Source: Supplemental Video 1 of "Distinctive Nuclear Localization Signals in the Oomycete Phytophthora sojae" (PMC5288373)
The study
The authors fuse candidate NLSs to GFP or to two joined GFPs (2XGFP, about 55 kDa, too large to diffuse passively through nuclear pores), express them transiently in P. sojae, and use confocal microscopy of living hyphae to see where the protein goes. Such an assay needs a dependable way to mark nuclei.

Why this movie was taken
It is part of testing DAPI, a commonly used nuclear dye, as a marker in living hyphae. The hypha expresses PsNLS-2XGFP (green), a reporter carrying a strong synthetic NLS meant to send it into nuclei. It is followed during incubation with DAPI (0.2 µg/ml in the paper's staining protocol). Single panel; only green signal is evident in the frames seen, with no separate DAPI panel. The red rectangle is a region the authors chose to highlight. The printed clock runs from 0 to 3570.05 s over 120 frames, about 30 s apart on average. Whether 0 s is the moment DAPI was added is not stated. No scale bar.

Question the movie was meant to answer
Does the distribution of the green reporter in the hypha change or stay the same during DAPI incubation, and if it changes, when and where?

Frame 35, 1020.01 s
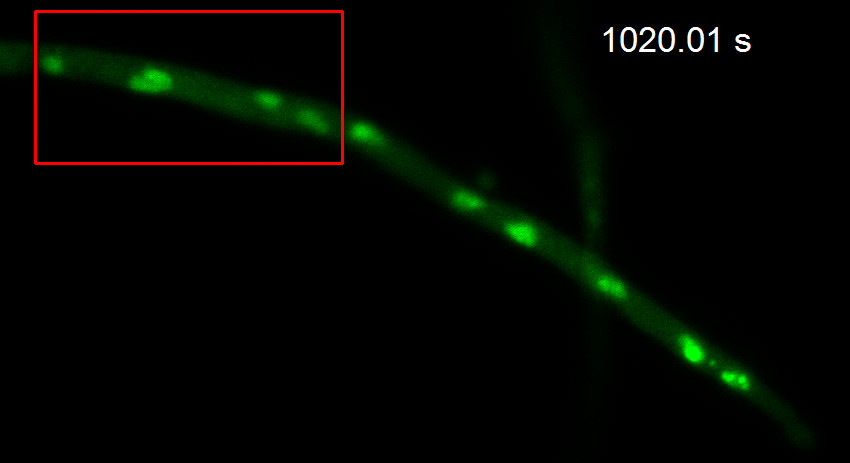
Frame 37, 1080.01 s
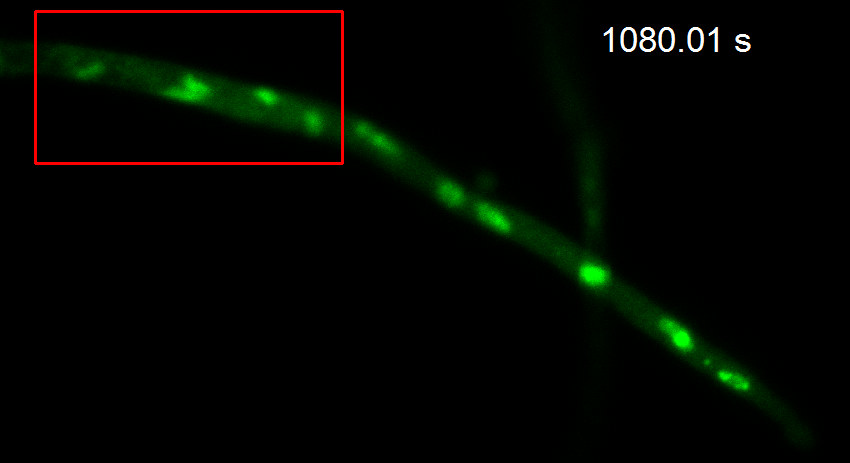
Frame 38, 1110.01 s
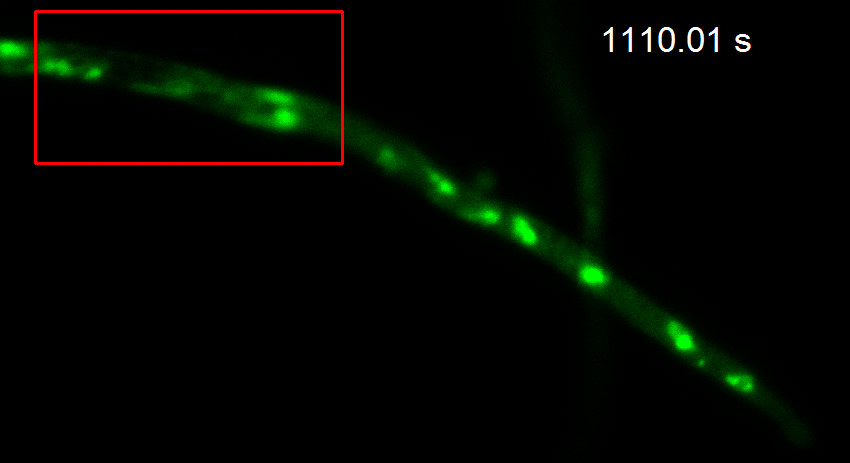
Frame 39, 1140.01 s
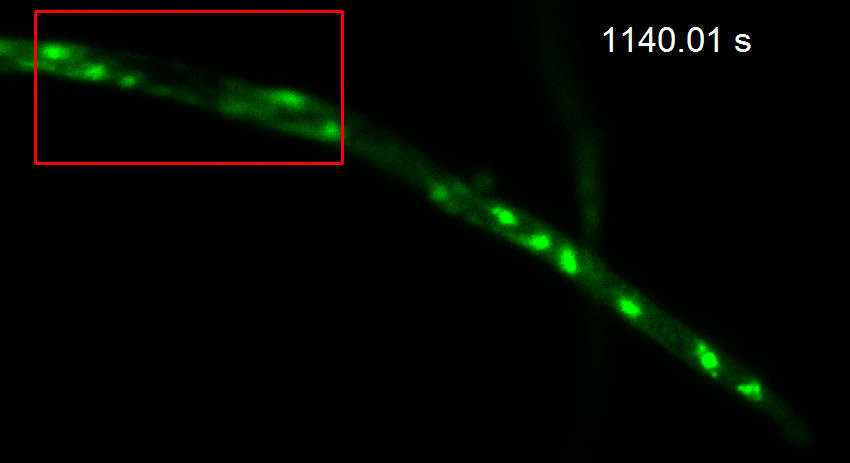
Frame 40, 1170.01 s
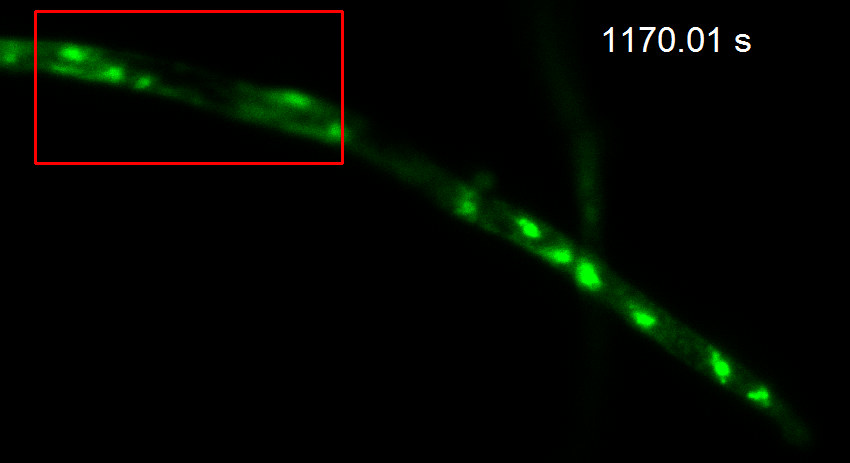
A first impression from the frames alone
A roughly one-minute tipward surge marks a lasting switch from active nuclear traffic to arrest. Seen: nuclei move independently and in both directions until about 1080 s. Most are then displaced tipward by 1110-1170 s, and by 1320 s they hold order and shape, with only slow creep for the rest of the hour. The suddenness looks like a threshold event rather than gradual poisoning. Inference: energy failure, turgor collapse or cytoskeletal breakdown could each produce it. Dye, light dose and mounting stress cannot be separated here.

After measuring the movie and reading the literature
A sudden tipward cytoplasm surge, then lasting standstill
In one water-mould hypha filmed during DAPI incubation, nuclei shuttled for 18 minutes, were then swept towards the tip by a wave lasting one to two minutes that crowded the tip end and left a dim gap behind, and afterwards showed only slow creep for about 40 minutes.

Phytophthora hyphae are multinucleate tubes in which nuclei move both ways, partly dragged by cytoplasm. What this movie cannot show comes first: it is one hypha, with no DAPI-free film, no light control and no second movie, so neither dye nor mechanism can be named.

What is seen is clear. Nuclei moved 3-5 px per 30 s for 18 minutes without slowing. Between 1050 and about 1200 s, 7 of 7 tracked distal nuclei were carried tipward, six of them plainly visible and one linked by order. Afterwards fast movement vanished: 4 of 2920 window measurements reached 3 px from frame 47 on, against 56% before, and planted shifts in the same frames were all recovered. The first reader's observation stands.

Two details refine it. The surge travels from base to tip: basal material moved +24 px while the tip end still drifted back. It is also graded, 200 px at the base of the tracked group and 46 px near the tip, shortening their span by 32% and leaving a dim gap. The signal ahead widened by roughly 10%. Cytoplasm pushed or contracted against a closed end fits better than uniform collapse. A stage jolt does not fit, because the neighbour shifted only about 3 px.

Several measurements count against a pure threshold event. The visible tip had receded about 20 px, and cytoplasm in the boxed region had brightened, before the surge. The neighbouring hypha became quiet gradually and never surged, so the surge is 1 of 2 hyphae. Arrest is followed by slow creep back towards the base of 7-26 px, and the gap partly refills. A slow decline ending in a sudden surge is therefore possible.

The paper shows the same hypha in Figure S1C and reads the change as nuclear disintegration with reporter release. It does not discuss movement in the passages found. My evidence on release is mixed: distal bright-pixel share does not fall across the surge, but mid-hypha contrast falls by about a quarter and boxed regions keep losing contrast later. Transport and packing contribute to the abrupt change; release is not excluded.

Tipward retraction with an emptied base is known in P. infestans, and I recall, without verification, apex-directed contractions in irradiated Saprolegnia. I class this as a new case of a known kind, of modest interest, useful mainly as a caution in reading DAPI artefacts. Repeating the film without DAPI, and with actin and calcium readouts, would decide.

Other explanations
(a) Gradual impairment that ends in a surge: for, tip recession, earlier cytoplasmic brightening and gradual quieting of the neighbour; against, no fall in nuclear speed beforehand. About 35% as background cause; compatible with the description above. (b) Uniform turgor collapse at the surge: against, tip moved <=2-3 px and the distal signal widened; slower partial turgor loss or a leak outside view is not excluded. About 15%. (c) Microtubule/motor failure alone: explains arrest, not a 200 px wave; about 5%. (d) Stage jolt or focus jump: neighbour stable, displacement graded; <3%. (e) The paper's reading, nuclei disintegrate and release reporter at 18-18.5 min: mixed. Against a general release: distal bright-pixel share 0.539 -> 0.541 and mid 0.528 -> 0.666 (frames 37 -> 41, threshold 90; distal flat and mid up at 120 and 150 as well). For it, or for packing: mid p97/median fell 4.69 -> 3.63 across the surge, and box ratios later fell 2.45 -> 1.93 and 2.29 -> 1.58; distal share fell to 0.458 by frame 116. Release cannot be excluded.

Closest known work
Nearest opened: PMC5306229 (Kots 2016, P. infestans; passages): cytoplasm retracts tipward and the base is rapidly depleted before a plug forms. Same: oomycete, tipward retraction leaving an emptied base. Differs: tied to germ-tube/hyphal plug formation; no base-to-tip front followed by nuclear arrest in the passages read. PMC6775453 (P. palmivora nuclei; opened, passages): bidirectional movement, bulk drag, moving and still hyphae side by side; makes the pre-surge traffic ordinary. PMC9187236 (opened, passages): nothing relevant beyond references. PMC2794216 (Neurospora bulk flow): could not be opened. From memory, unverified and not found: Jackson and Heath, apex-directed contractions after UV in Saprolegnia; McKerracher and Heath, polarised movement with arrested organelles in Basidiobolus. Left as new: the time course of one surge-then-arrest event during DAPI incubation in P. sojae.

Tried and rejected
My first draft said leakage develops after the surge; a check contradicts this, since cytoplasm in the box brightened before it, so it is withdrawn. The draft's 'tip stayed in place' is limited to frames 37-41. The draft's 'little net traffic from the start' in the neighbour is replaced by gradual quieting. Other checks: drift, illumination steps and saturation (saturated share of the strip 0.4-0.9%), texture (mid roughness 0.209 -> 0.276, distal no rise). Window tracking at 37->38 is aliased, so nuclear order was used. First centreline fit failed and was redone.

